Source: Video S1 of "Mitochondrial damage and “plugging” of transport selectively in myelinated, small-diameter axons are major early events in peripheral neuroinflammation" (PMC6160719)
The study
The authors use in vivo confocal microscopy of the saphenous nerve in anaesthetised mice to examine axonal mitochondria and their transport in experimental autoimmune neuritis (EAN), a model of Guillain-Barré syndrome, induced by immunisation with peripheral nerve myelin and myelin peptides plus adjuvants.

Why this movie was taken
It shows the exposed, desheathed nerve in the thigh of an EAN mouse on the first day of neurological signs, filmed immediately after exposure ("t0"). Single panel. Red: TMRM, a dye that accumulates in mitochondria with preserved membrane potential, in axons and other cells. Green: isolectin IB4, which labels the surface of inflammatory cells and, faintly, myelin. The mice are Thy1-CFP-S positive or negative littermates; no CFP channel is evident here. Fixed overlays: green arrows point to IB4-labelled inflammatory cells, the circle marks one such cell, and the white arrow marks one axon. Printed clock 0 to 186 s over 50 frames (about 3.8 s apart). Scale bar 20 µm.

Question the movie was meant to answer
At disease onset, how are axonal mitochondria and inflammatory cells distributed in the nerve, and how does each behave over a few minutes?

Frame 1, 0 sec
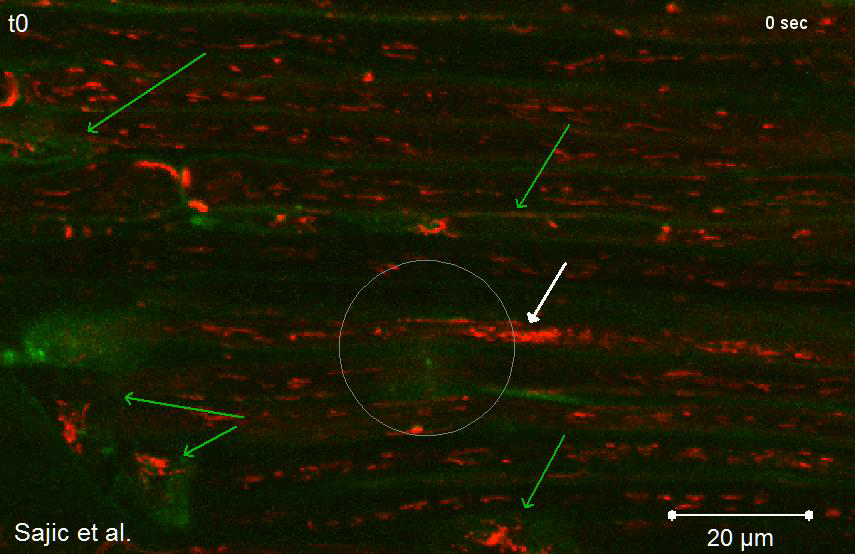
The saphenous nerve is a bundle of parallel axons, many wrapped in Schwann-cell myelin, and each depends on mitochondria spread along its length to supply ATP for ion pumping and transport. In healthy nerves most axonal mitochondria are stationary at any moment, while kinesin carries some outward along microtubules and dynein returns others to the cell body. In EAN, immune cells enter the nerve and attack myelin; the recording will test whether mitochondria stay polarised and mobile beside them, and how the immune cells behave.

At this first moment many axons still hold polarised mitochondria, since TMRM fills short rods aligned with the fibres. Their distribution is uneven: the arrowed axon packs them into a dense cluster at the edge of the circled area, perhaps because transport is locally stalled, although one frame cannot show that. IB4 marks inflammatory cells among the fibres, including a large, diffuse one at the left and a faint one in the circle. Some contain or lie against compact, irregular TMRM clumps, probably their own mitochondria. The bright curved TMRM profiles bordering one fibre look non-axonal, perhaps Schwann-cell or immune-cell cytoplasm. Inflammation is therefore already established, without wholesale loss of mitochondrial potential, but dim stretches could be depolarised, sparsely populated or out of focus.

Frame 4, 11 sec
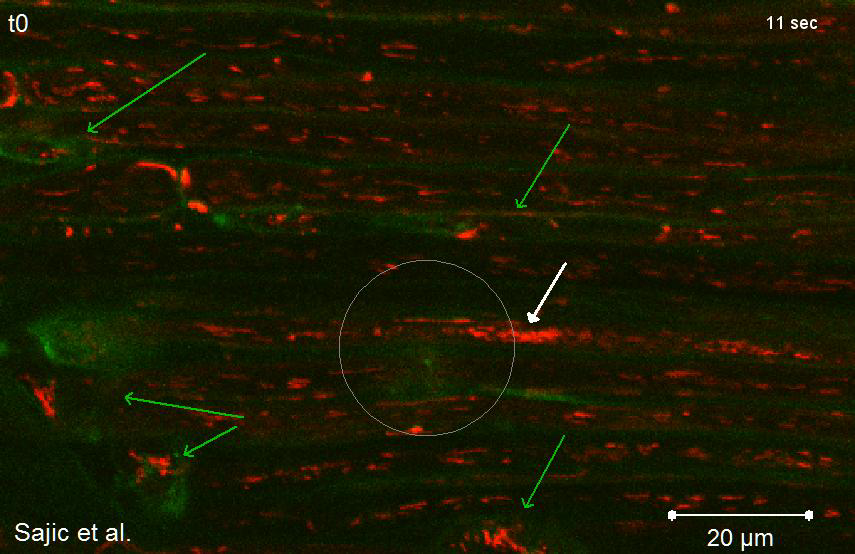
The inflammatory cells are already crawling, while almost all axonal mitochondria stay where they are. At the lower left, one irregular TMRM cluster shifts about 5 µm away from the neighbouring arrowed cell and changes from branched to compact. Beneath the upper fibres, another slides about 5 µm along the fibre direction and tightens, and the IB4-labelled cell at the upper left advances along the fibres. A round, IB4-bright body beside the blunt end of the large diffuse cell also slides to the edge of the field, perhaps the rear of a departing cell. Clusters that move and deform this way support the idea that they are mitochondria carried inside immune cells. Because these cells head in different directions past fixed axonal mitochondria, tissue drift cannot explain the movement. Roughly 0.5 µm/s is brisk, and probably reflects actin-driven amoeboid migration through spaces between fibres.

The arrowed axon's cluster holds its position and TMRM signal, so it remains polarised. That fits local stalling, but most axonal mitochondria normally rest, so 11 s cannot establish a transport defect. The faint circled cell barely changes.

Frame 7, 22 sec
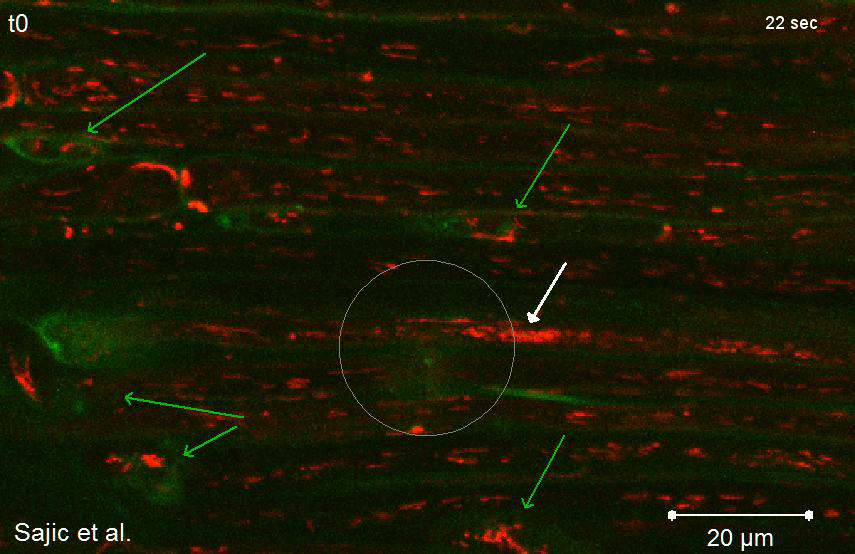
The infiltrating immune cells keep migrating, each on its own course, while the axonal mitochondria around them stay put. The arrowed cell beneath the upper fibres moves another 5 µm or so along the fibre direction, and its TMRM cluster, compact before, opens into a cup shape between IB4-labelled patches. Its mitochondria therefore gather and spread as the cell body deforms, probably squeezed by the narrow endoneurial gap. The upper-left cell follows its fibre more slowly, its IB4 outline now enclosing several polarised mitochondria.

At the lower left, the elongated TMRM cluster advances about 4 µm, and a faint IB4 spot follows behind it, perhaps the rear of the same cell. Its arrowed neighbour stays but splits its mitochondria into separate clumps. The large diffuse cell also stays, so not all inflammatory cells are migrating; it may be a more settled macrophage.

The arrowed axon's cluster is unchanged: still polarised and stationary. The circled cell shows no clear movement.

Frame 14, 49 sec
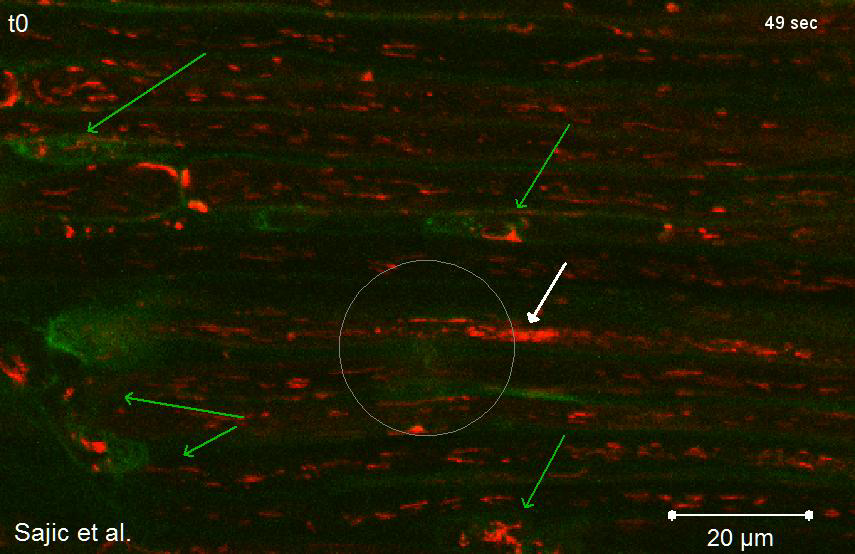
The lower-left arrowed immune cell, until now rearranging in place, polarises and sets off. From about 30 s it elongates: a strand of polarised mitochondria extends ahead, ending some 10 µm in front of the rest by 49 s, while an IB4-rich, rounded rear follows by about 5 µm. This front-to-rear layout fits amoeboid migration, with the rear probably pulled in by actomyosin contraction. The cell follows a faint curved IB4-labelled line, perhaps a matrix or vessel boundary that guides it.

Axonal transport is also running. In the fibre beside the bottom arrowed cell, a short polarised mitochondrion travels about 5 µm between 38 and 49 s while its neighbours stay fixed. Its 0.45 µm/s is no slower than the 0.3 µm/s average in resting healthy saphenous axons (PMC3876979), so transport in this axon is working.

Beneath the upper fibres, an unarrowed cell glides about 6 µm while its mitochondria fade, probably by leaving focus. The arrowed cell ahead of it mostly pauses, its mitochondria closing into a ring, so individual cells alternate between crawling and reshaping.

The arrowed axon's cluster neither moves nor loses TMRM. The circled cell stays in place, but its IB4 spot dims from about 38 s, through focus or withdrawal from the plane.

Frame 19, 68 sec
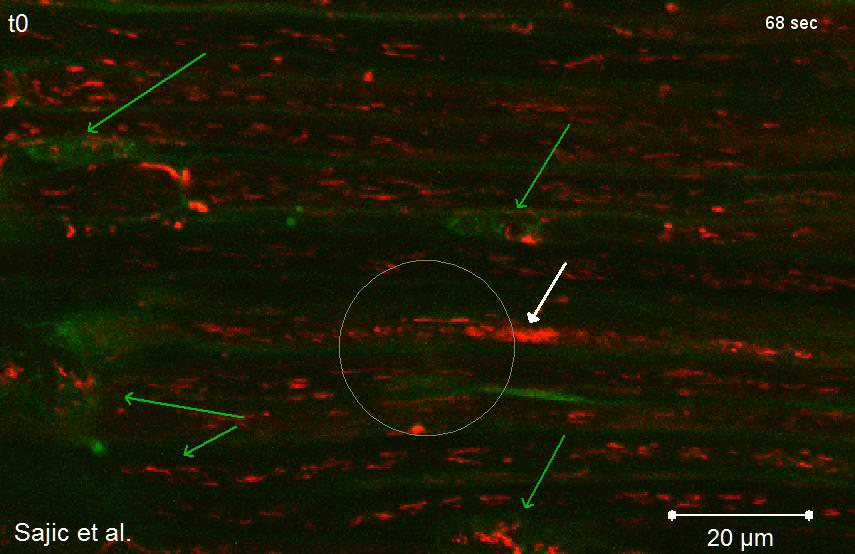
The migrating immune cell at the lower left completes the stride it began by 49 s: its contents surge forward, then its rear follows. Between 49 and about 60 s its polarised mitochondria stream some 8 µm toward the large diffuse cell, then spread into branched fragments as the front widens and slows. Meanwhile its broad rear narrows into a small, bright IB4-rich knob. This looks like a uropod, the tail of an amoeboid cell, where actomyosin contraction probably squeezes cytoplasm forward and folds or concentrates surface membrane.

Beneath the upper fibres, the arrowed cell resumes crawling after about 60 s, moving roughly 4 µm, and the unarrowed cell behind it shrinks to IB4 spots, perhaps a tail leaving the focal plane. The large diffuse cell's sharp edge softens as the migrating cell nears, possibly through contact or a focus change. The bottom arrowed cell reshapes, and a second group of polarised mitochondria brightens beside its main cluster at the field edge.

In the fibre beside it, the travelling mitochondrion covers another 5 µm at about 0.4 µm/s and by 60 s reaches a stationary group, where it can no longer be told apart. Transport past resting mitochondria therefore continues. The arrowed axon's cluster remains polarised and immobile, while the circled cell stays in place but has lost some IB4 signal.

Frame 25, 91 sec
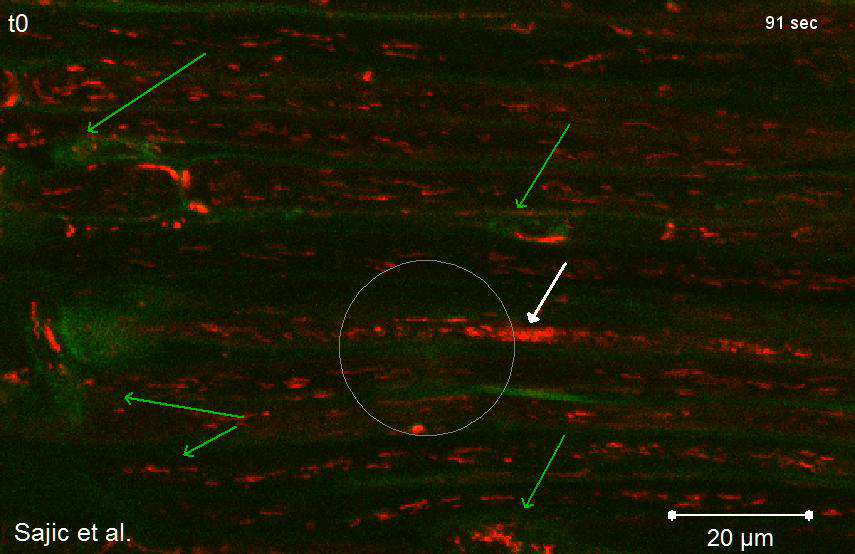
The lower-left immune cell is now turning across the fibres, squeezing past the blunt edge of the large diffuse IB4-labelled profile. Its leading mitochondria advance steadily by about 8 µm, at roughly 0.4 µm/s, and its branched fragments straighten into two parallel strands. The cell is probably being flattened in a narrow gap, with its mitochondria aligning to the direction of movement. The IB4-rich tail knob fades after about 76 s, either retracted into the body or out of focus.

The diffuse profile's edge sharpens again and stays put as the cell passes, so the earlier softening was not lasting disruption. Because the profile tapers into a fibre, a swollen myelin end is an alternative to a macrophage.

Beneath the upper fibres, the arrowed cell advances 4–6 µm, its rear catching up with its front while its mitochondria flatten into a crescent along one side. The upper-left cell creeps about 3 µm. In the fibre beside the bottom arrowed cell, a second axonal mitochondrion sets out from 72 s along the path of the first, covering nearly 6 µm in the same direction at about 0.3 µm/s, so that axon is still delivering mitochondria. The arrowed axon's cluster remains polarised and fixed amid this traffic, and the circled cell shows no clear movement.

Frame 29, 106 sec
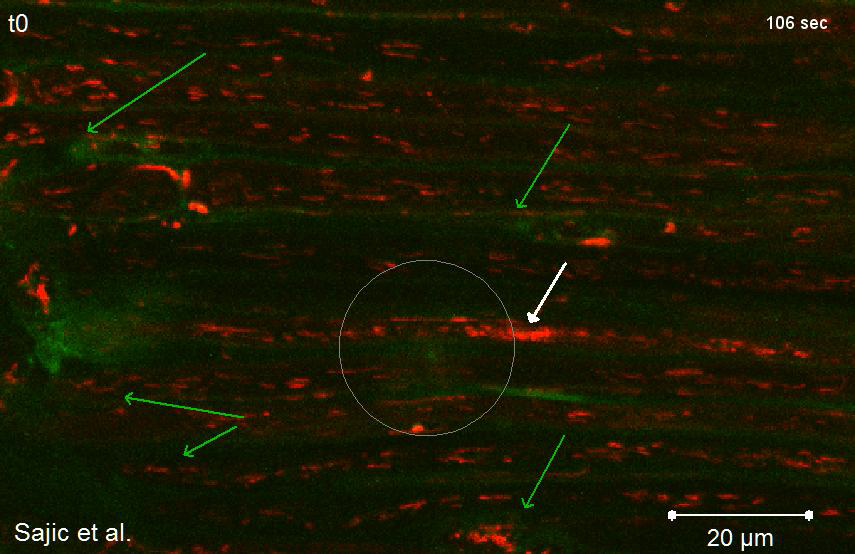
The lower-left immune cell keeps crossing the fibres past the diffuse profile, and its rear now closes up behind it. The leading mitochondria fork at about 95 s and advance roughly 6 µm overall, while the IB4-labelled rear is drawn forward about 7 µm and, by 106 s, condenses into a brighter, irregular patch beside the profile's edge. This probably reflects actomyosin contraction pulling the rear through the gap and gathering its surface membrane. The tail whose knob faded was therefore probably spread out or out of focus, not fully retracted.

The arrowed cell beneath the upper fibres glides about 6 µm at 0.4 µm/s. Its mitochondrial crescent contracts into a short bar near the front, with faint IB4 trailing. The upper-left cell creeps about 2 µm, and a TMRM-bright structure, glimpsed at the left edge at about 57–68 s, enters again, possibly another immune cell.

The arrowed axon's dense cluster stays polarised and fixed within about 0.7 µm. Just beside it, however, a long mitochondrion along the same fibre's edge begins to divide or separate, and one piece starts to slide away from the cluster. Not every mitochondrion here is locked in place. A faint IB4 spot is slightly clearer in the circle, but shows no convincing displacement.

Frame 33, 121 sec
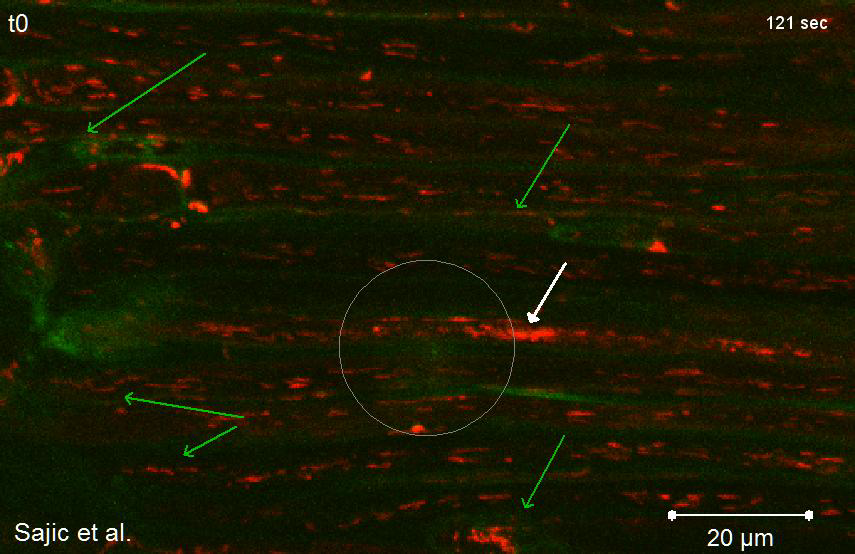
The arrowed immune cell beneath the upper fibres makes the fastest run so far, stretching as its front outpaces its rear. Its mitochondria travel about 9 µm along the fibres, slowing from roughly 0.6 to 0.5 µm/s, and contract from a bar into a compact wedge at the front. The IB4-labelled rear covers about 6 µm, so the cell lengthens by a fifth or less, to about 18 µm. Front extension is probably outrunning rear retraction in the narrow gap. As the cell arrives beside a TMRM-bright clump that had stayed in this gap since the start, the clump dims, probably pushed out of focus by the passing cell, although depolarisation is not excluded.

The lower-left cell instead moves its bulk across the constriction. The patch beside the diffuse profile thins to a narrow IB4-labelled neck, while the leading part, advanced about 5 µm, rounds out with an IB4 outline. Its TMRM dims, more likely through spreading or leaving focus than depolarisation. The profile keeps its place, so it is not being dragged along.

The upper-left cell stays nearly still, and a large mitochondrial cluster moves into view behind it. The arrowed axon's cluster remains polarised and immobile, while the loose mitochondrion beside it slides 2–3 µm away. The circled cell stays in place.

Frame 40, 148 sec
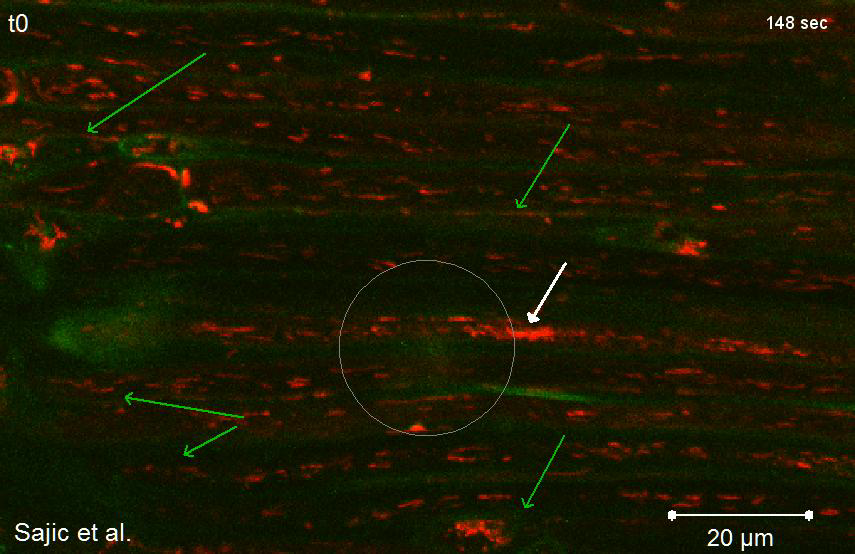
The migrating immune cells now bring their rears up to their fronts. The lower-left cell clears the diffuse profile: its IB4-labelled neck lets go and by 148 s is a short tail some 8 µm further on, while its mitochondria barely advance but regather into a bright, branched cluster. This recovery of TMRM supports spreading or focus, not depolarisation, as the cause of the earlier dimming. The profile's blunt edge remains, so the cell passed by without visibly damaging it.

Beneath the upper fibres, the arrowed cell slows after about 125 s, its mitochondria covering only about 5 µm (under 0.2 µm/s). They loosen from a wedge into a ragged cluster as the IB4-labelled rear keeps pace or gains slightly, suggesting that the front has stopped outrunning the rear. The upper-left cell resumes crawling and shortens, its rear moving about 6 µm and sharpening around its mitochondria, probably by contraction.

The arrowed axon's cluster remains polarised and stationary, and the circled cell shows no clear movement.

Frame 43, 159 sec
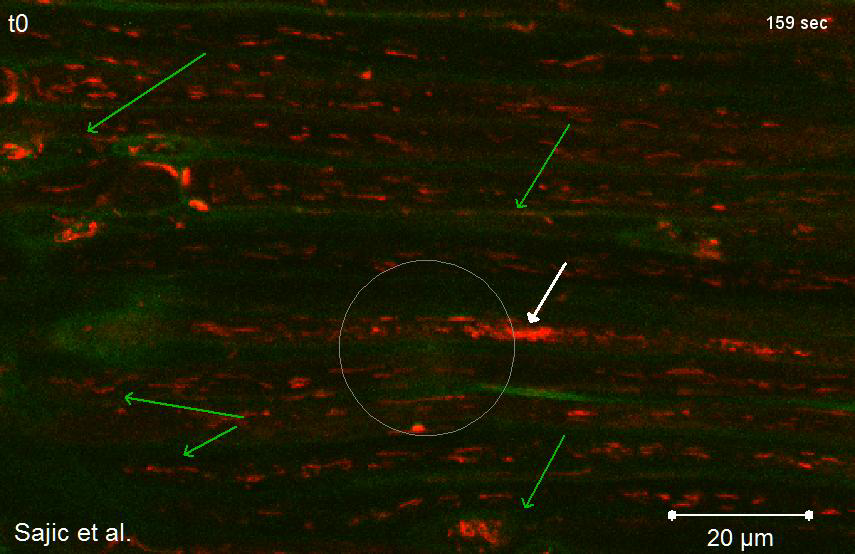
The lower-left immune cell, having cleared the diffuse profile, turns from crossing the fibres to travelling along them. Its polarised mitochondria speed up to about 0.4 µm/s, covering some 4–5 µm, and change from a branched star into an open loop stretched along the new direction. The IB4-labelled tail shrinks and fades by 155–159 s, probably drawn in. The cell has likely entered a longitudinal endoneurial gap, where parallel fibres steer its front.

Beneath the upper fibres, the arrowed cell keeps moving as a unit: its IB4-labelled rear and leading mitochondria each advance about 2.5–3 µm. The mitochondria stay bunched but dim by about a quarter, probably through focus. The fixed TMRM-bright clump that faded as this cell squeezed past is brightening again where it was, so its mitochondria were probably displaced from the focal plane and had kept their potential. It likely belongs to a cell resident in the gap. The upper-left cell pauses, its outline loosening as some mitochondria gather toward its rear.

The diffuse profile's edge blurs again without moving, and because this recovered before, a focus change is likelier than damage. The arrowed axon's cluster remains polarised and stationary, and the circled cell stays faint and in place.

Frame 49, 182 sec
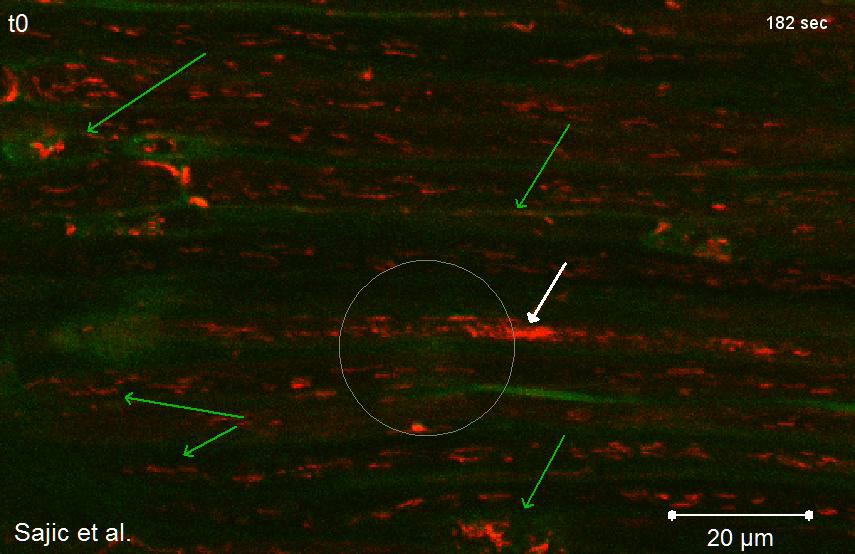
The lower-left immune cell now runs along the fibres, supporting the idea that it has entered a longitudinal gap. Its leading mitochondria advance about 9 µm at 0.6 µm/s until 174 s, then nearly stop, while its cluster breaks into thin strands. At 178 s a small polarised clump appears roughly 8 µm behind, within faint IB4 label. This may be mitochondria left in a stretched rear coming into focus, although a following cell is possible.

At the left edge, the earlier TMRM-bright arrival creeps 3–4 µm inward and gains an IB4 outline, confirming it as another inflammatory cell. The neighbouring upper-left cell stays put, its mitochondria framing a dark centre, probably the nucleus. Beneath the upper fibres, the arrowed cell nearly halts at its front while its rear closes by about 4 µm, drawing level with the fixed TMRM clump, which has largely regained its signal. The bottom arrowed cell gains a clearer IB4 outline, and the second mitochondrial group seen beside it earlier, absent since about 114 s, returns, by spreading, focus or entry of another cell.

In the upper fibres an axonal mitochondrion drifts 2–3 µm at about 0.1 µm/s in the same direction as most earlier movers. The arrowed axon's cluster stays polarised and stationary, and the circled cell does not move.

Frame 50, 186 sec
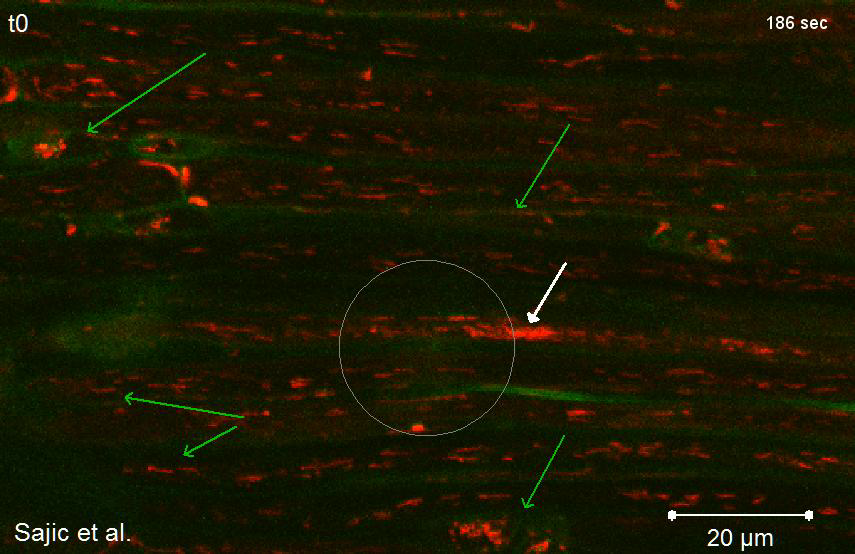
In the last 4 s the inflammatory cells rearrange internally more than they travel. The arrowed cell beneath the upper fibres has halted, with its own polarised mitochondria gathered at its front. The TMRM clump now beside its rear is the one that has sat in this gap since the start, so it probably belongs to another cell. The former lower-left cell also stops: its leading strands gather into a smaller cluster while the rear clump stays behind, with faint IB4 label between them, favouring one stretched cell over a follower. The left-edge arrival tightens its mitochondria beneath a more even IB4 outline.

In a fibre near the bottom arrowed cell, rods brighten and others fade at once, more likely from a small focus shift than from transport.

The arrowed axon's cluster ends where it began, to within about 1 µm, and still polarised. The circled cell never left its place, although its IB4 label has weakened. Over three minutes, then, mobile and settled inflammatory cells coexist beside mostly stationary, polarised axonal mitochondria, with a minority being transported, nearly all in one direction. The cluster is compatible with a local accumulation, but transport in this nerve is not abolished, and without a healthy nerve for comparison the movie cannot say whether it is reduced.

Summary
Peripheral axons depend on mitochondria distributed along their length, and in this EAN nerve those mitochondria share a narrow endoneurial space with crawling inflammatory cells. At 0 s, most fibres hold TMRM-labelled, and therefore polarised, mitochondria as short rods, while the arrowed axon packs them into a dense cluster. That cluster is still polarised and within about 1 µm of its place at 186 s. Most other axonal mitochondria rest, but a minority travel at about 0.1–0.45 µm/s. The clearest covers nearly 10 µm at 38–60 s beside the bottom arrowed cell, and a second follows at 72–95 s.

Several inflammatory cells migrate in bouts. The lower-left cell polarises from about 30 s, crosses the fibres past the diffuse IB4-labelled profile at 76–148 s, then turns along them until about 174 s. The arrowed cell beneath the upper fibres travels roughly 40 µm, runs fastest near 106–121 s, shortens later and halts by 186 s. A fixed TMRM clump in its path fades as it squeezes past (114–133 s) and largely recovers by 182 s. Front extension alternates with rear closure, probably through actin protrusion and actomyosin contraction. The circled cell stays put while its IB4 label weakens, and the bottom cell mainly reshapes.

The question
The movie answers this partly. It is clear on distribution and immune behaviour: inflammatory cells lie between the fibres from 0 s; some crawl along or across them (49, 106, 148 s), one enters at the left edge (106–186 s), and the circled cell remains stationary. Axonal mitochondria are widespread, polarised and mostly stationary, with one dense, immobile cluster (0–186 s). Transport is not abolished: about 40 moving stretches can be followed, more than 90% in one direction. Beside the cluster itself, one mitochondrion separates and slides about 5 µm the opposite way (91–129 s).

It does not establish whether transport is reduced. Most mitochondria also rest in healthy saphenous axons, where movers average about 0.3 µm/s (PMC3876979), and there is no healthy nerve here. The orientation of the nerve is not marked, so the main direction cannot be called anterograde, although that is likely. Dim stretches cannot be assigned to depolarisation, nor can the cluster be attributed to immune cells, since it was present at the start.

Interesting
1. Migrating cells often carry their mitochondria ahead of an IB4-rich rear (106, 121, 148 s). In crawling T cells mitochondria usually polarise to the rear (PMC3428288), so this may reflect another cell type or confinement. I am fairly sure of the arrangement, unsure of its cause. Membrane and nuclear reporters, with microtubule or actomyosin inhibitors, would test it.

2. The arrowed cell beneath the upper fibres averages about 0.2 µm/s over the movie, with runs near 0.6 µm/s, probably fast for a settled tissue macrophage. Cell identity is uncertain. Lineage reporters such as Ly6G, CCR2, CX3CR1 or CD2 would settle it.

3. The diffuse IB4-labelled profile has a blunt end, tapers into a fibre and stays put while a cell squeezes past. It could be a settled macrophage or swollen myelin near a node. Dim TMRM wisps change shape inside it (15–72 s), which leans toward a living cell. Confidence is low, because its edge varies with focus and it fades by 186 s. Z-stacks with myelin, nodal and macrophage markers would distinguish these.

